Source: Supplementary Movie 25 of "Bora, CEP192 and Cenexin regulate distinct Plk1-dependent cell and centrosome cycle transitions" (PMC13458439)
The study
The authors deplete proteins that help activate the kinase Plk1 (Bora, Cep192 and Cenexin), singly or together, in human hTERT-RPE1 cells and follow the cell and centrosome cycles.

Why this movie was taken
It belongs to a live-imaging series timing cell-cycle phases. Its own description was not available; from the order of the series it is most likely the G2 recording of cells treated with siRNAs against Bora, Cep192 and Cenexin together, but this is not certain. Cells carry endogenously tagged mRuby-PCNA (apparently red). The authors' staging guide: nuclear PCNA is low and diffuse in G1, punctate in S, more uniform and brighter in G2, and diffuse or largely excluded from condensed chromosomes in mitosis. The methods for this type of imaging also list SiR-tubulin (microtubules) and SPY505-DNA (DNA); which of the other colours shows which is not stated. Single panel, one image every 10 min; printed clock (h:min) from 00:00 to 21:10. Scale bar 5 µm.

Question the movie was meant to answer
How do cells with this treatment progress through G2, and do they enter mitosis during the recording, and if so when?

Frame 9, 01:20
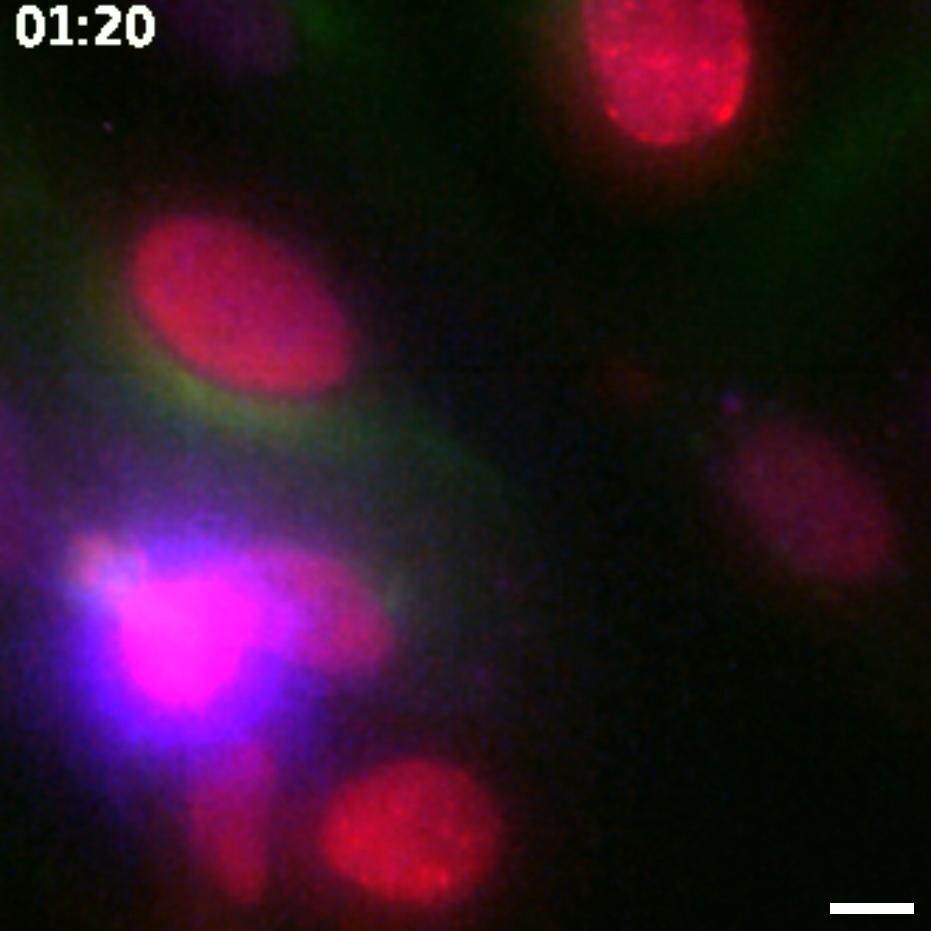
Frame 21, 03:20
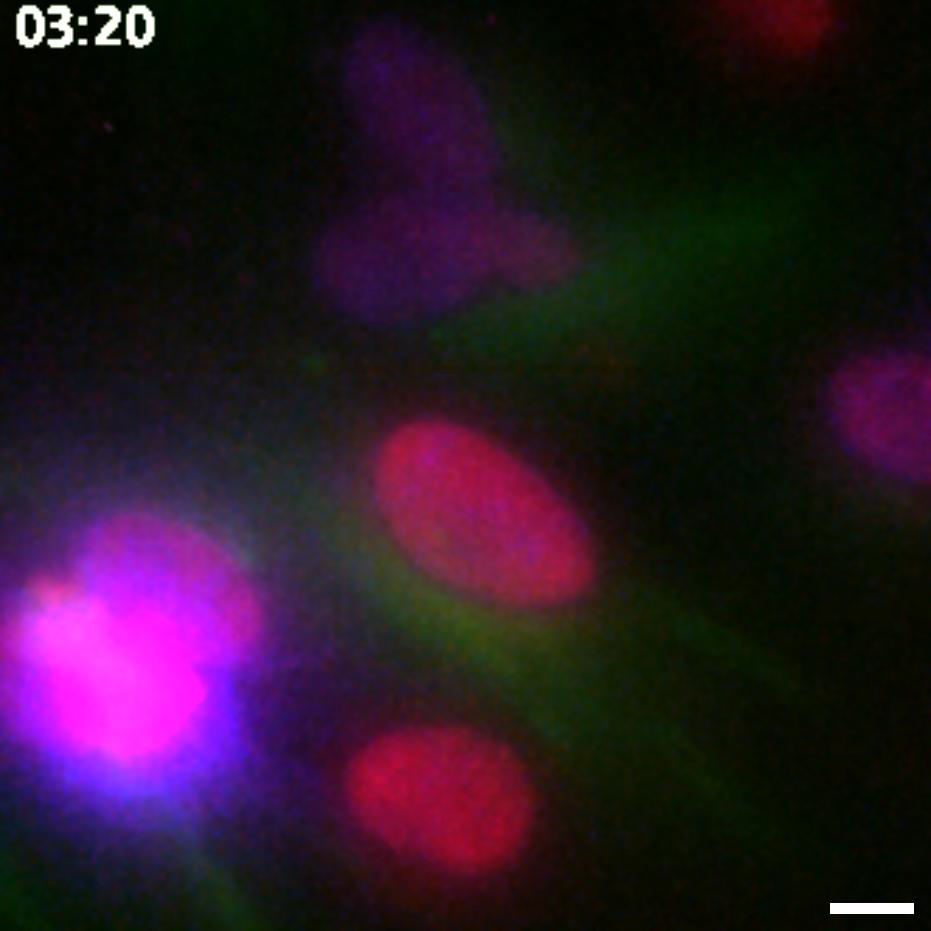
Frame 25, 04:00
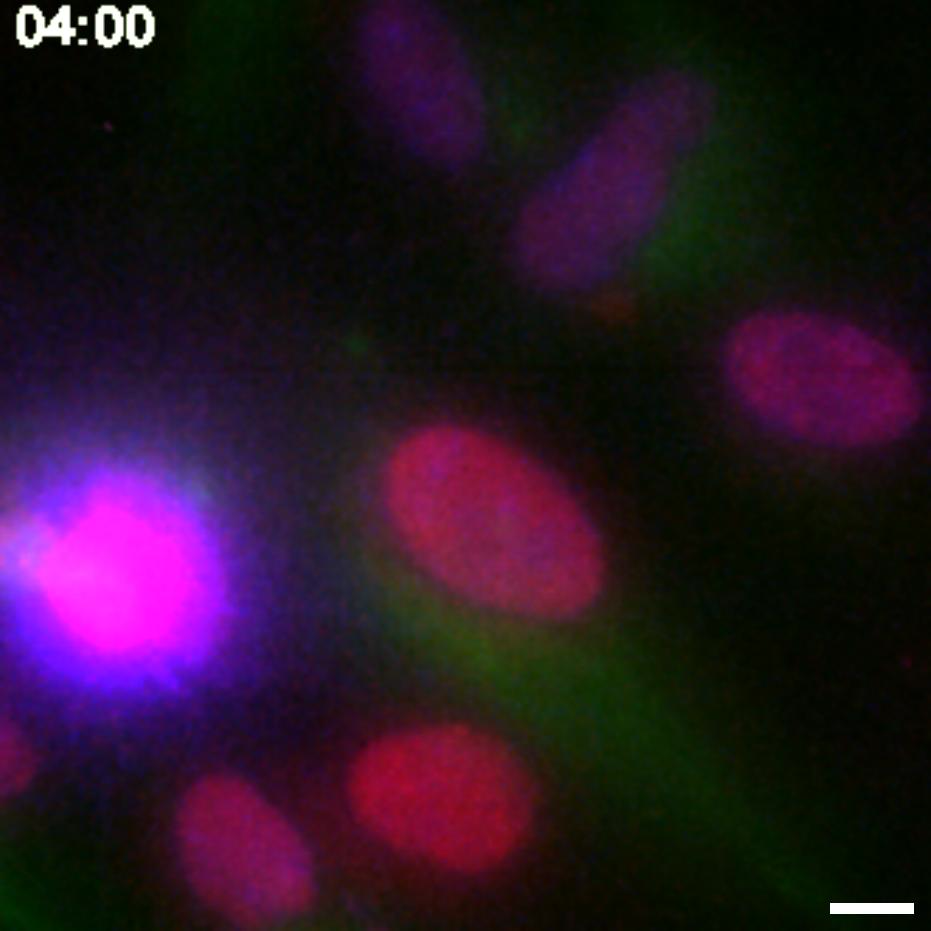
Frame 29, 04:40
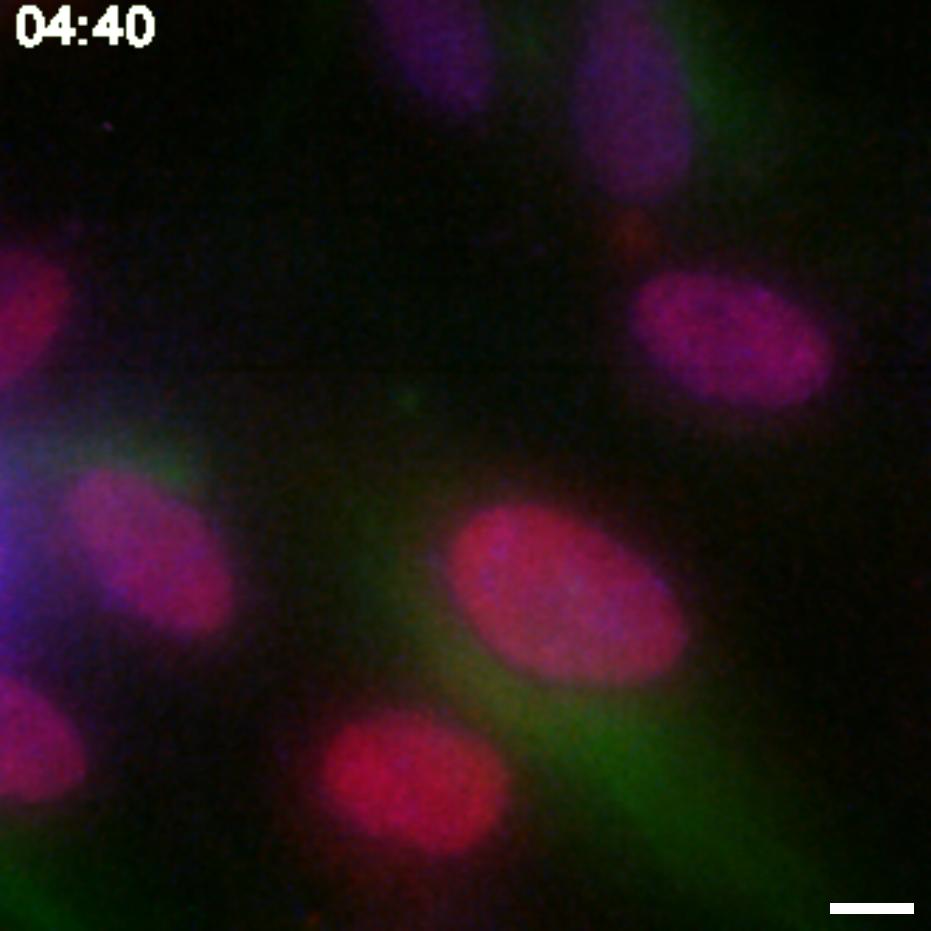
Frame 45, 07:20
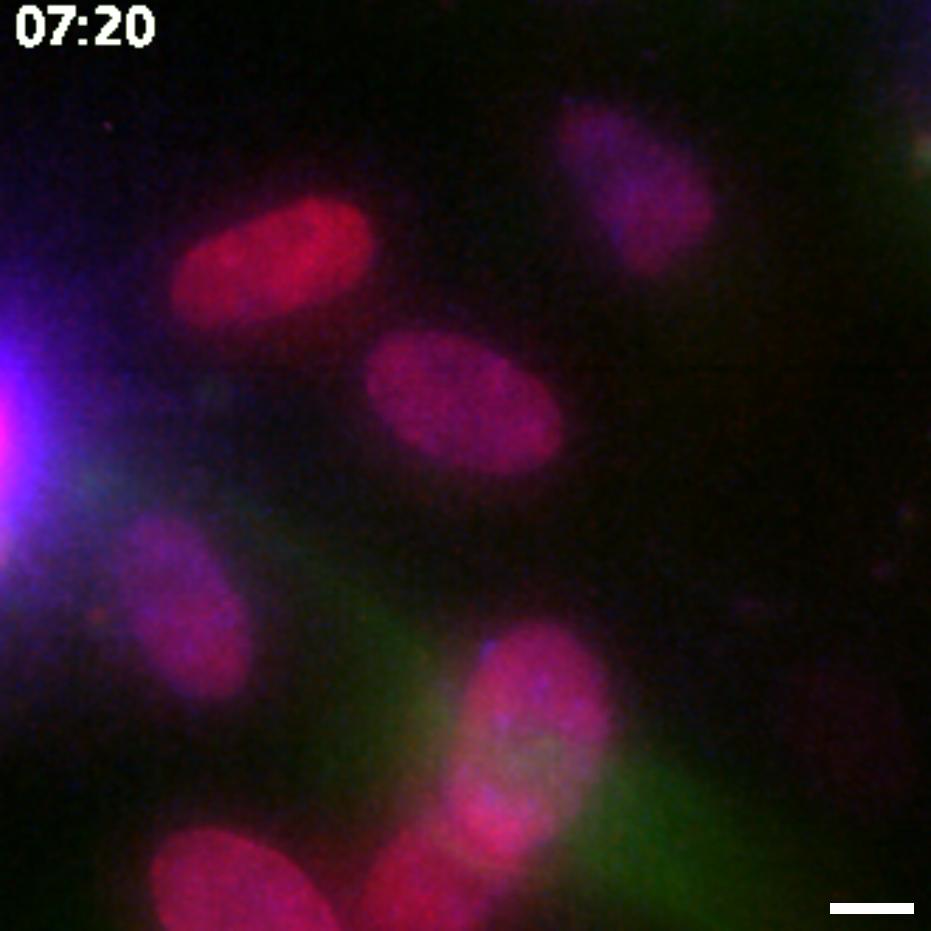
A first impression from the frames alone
A cell stays in G2 for over 20 h, then its nucleus collapses within about 20 min without a visible mitosis. Seen: the last replication focus is gone by 00:10-00:30. The nucleus stays intact and PCNA-rich to 20:50. It shrinks with clumped chromatin at 21:00 and is a compact saturated mass by 21:10, while the process retracts and the microtubule signal collapses to one side. Known: mitotic cells normally round up and PCNA disperses from condensed chromosomes. Inference: the cell probably died directly from G2. The background frames the question as when cells enter mitosis, so death from G2 is a separate outcome that could distort G2-duration statistics if such cells are simply censored. The cause (low Plk1, DNA damage, siRNA, dye or light) is unresolved.

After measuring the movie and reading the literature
Cell stalled before division collapses without visible mitosis
One cell lacking three helpers of the kinase Plk1 waited about 20 hours after copying its DNA and then shrivelled within about 20 minutes with no sign of division, so it probably died; in all, two of the five followed cells with depleted proteins ended in such a collapse, and the cause is untested.

What could not be tested comes first. There is no death marker, no envelope or cyclin B reporter, no faster imaging and nothing after 21:10. The one control movie lasts 4.5 h, so toxicity over 20 h is untested. Fig. S3, which plots this co-depletion, was not available.

Plk1 helps drive cells from G2 into mitosis, so a long G2 is expected when its activators are removed. The question is how the followed cell leaves G2. Movie 25 shows cells depleted of Bora, Cep192 and Cenexin together.

The observation holds for this one cell. The last replication focus is gone by about 00:20-00:30. The nucleus stays whole and PCNA-rich to 20:50, about 20 h, against 4.6 h in the paper's controls. By 21:10 its area is 47%, DNA has clumped and then become one mass, and PCNA and DNA brightness rise together until about 70% of pixels are clipped. The process retracts and no spindle appears. The microtubule-rich body was already one-sided for hours.

The same measurement on the control mitosis goes the other way: PCNA signal over the DNA drops to 42% while a plate and spindle form. Neighbouring divisions are also caught at this frame rate. Death from G2 is the best reading, at about 80%.

Some measurements weaken it. Integrated PCNA falls by 14-16%, though clipping makes that a lower bound. In a Movie 24 metaphase some red still overlies the plate. Blue rises for hours, which fits slow condensation as described under Plk1 inhibition or dye build-up. A brief failed mitotic entry followed by death therefore stays at about 15%.

Across movies, 2 of 5 followed depleted cells collapse, 3 of 5 are intact at the last frame, and the control cell divides. The second collapse is the siBora cell of Movie 19, whose nucleus shrinks to 40% in 20 min. Its DNA and microtubule signals are too faint to exclude mitosis, and it jumps far in one step. That frame is the siBora end point in Fig. 3D.

The paper defines mitosis as PCNA leaving chromatin. I found no death or censoring rule in the passages searched; no data were excluded, and Fig. 3E plots durations only. That such collapses were counted as G2 completion is inference.

Death from G2 has been filmed before, so this is a new case of a known kind, in two cells. Cause and frequency are unknown. The next step is to rescore the 48-h recordings, controls included, as mitosis, death or still in G2.

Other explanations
1) Brief or failed mitotic entry followed at once by death (about 15%). For: Plk1-inhibited cells condense chromatin with an intact envelope (PMC11962124), blue rises for hours here, red can overlie a metaphase plate (Movie 24), and sampling is every 10 min. Against: no spindle, no clear rounding, red brightens sharply in the mass rather than falling as in the control.
2) Normal mitosis (<2%). Against: control and neighbouring mitoses look unlike this.
3) Tracking swap or a floating corpse landing on the cell (<3%). Against: both corpses stay visible and separate in the last frames and the nucleus changes shape in place.
4) Focus change or display scaling (<2%). Against: neighbouring nuclei and specks look unchanged from 20:50 to 21:10, by eye.
5) General toxicity rather than low Plk1. This concerns cause, is not excluded, and cannot be tested with a 4.5-h control.

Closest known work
Nearest opened: PMC3899331 (passages), live HeLa/Fucci2 imaging with Vpr; 6.1% of cells with yellow (G2) nuclei died, though death in S/G2 was called rare. Same: death scored from G2 by live imaging. Differs: viral protein, HeLa. PMC11962124 (passages): Plk1 inhibition delays or prevents mitotic entry, only 8% of RPE1 entering at high dose, with a prophase-like state. Same: cell line and delay. Differs: inhibitor; no interphase death in the passages returned. Abstracts only: PMC5029634, most deaths after cisplatin occur in interphase without mitotic entry; PMC12316910, damaged G2 cells bypass mitosis into tetraploid G1. Source PMC13458439 read by passage. Left as new: only that single RPE1 cells depleted of Plk1 activators show this collapse after long G2 (2 of 5 followed cells).

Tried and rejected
Automatic nearest-object tracking lost the cell; replaced by waypoints. The 21:10 entry in a check was off-centre and remeasured. Red-flooded frames not used. The saturated bodies entering at about 19:20 and 19:40 are not deaths of tracked cells and were not counted. Death rates dropped: one followed cell per movie, small crops. A Movie 26 neighbour with paired bright bodies from about 15:40 could not be classed. The equal length of Movies 24 and 25 (21:10) could not be interpreted. Movie 22 may stop just before mitosis, so 'intact' is not 'never divides'.

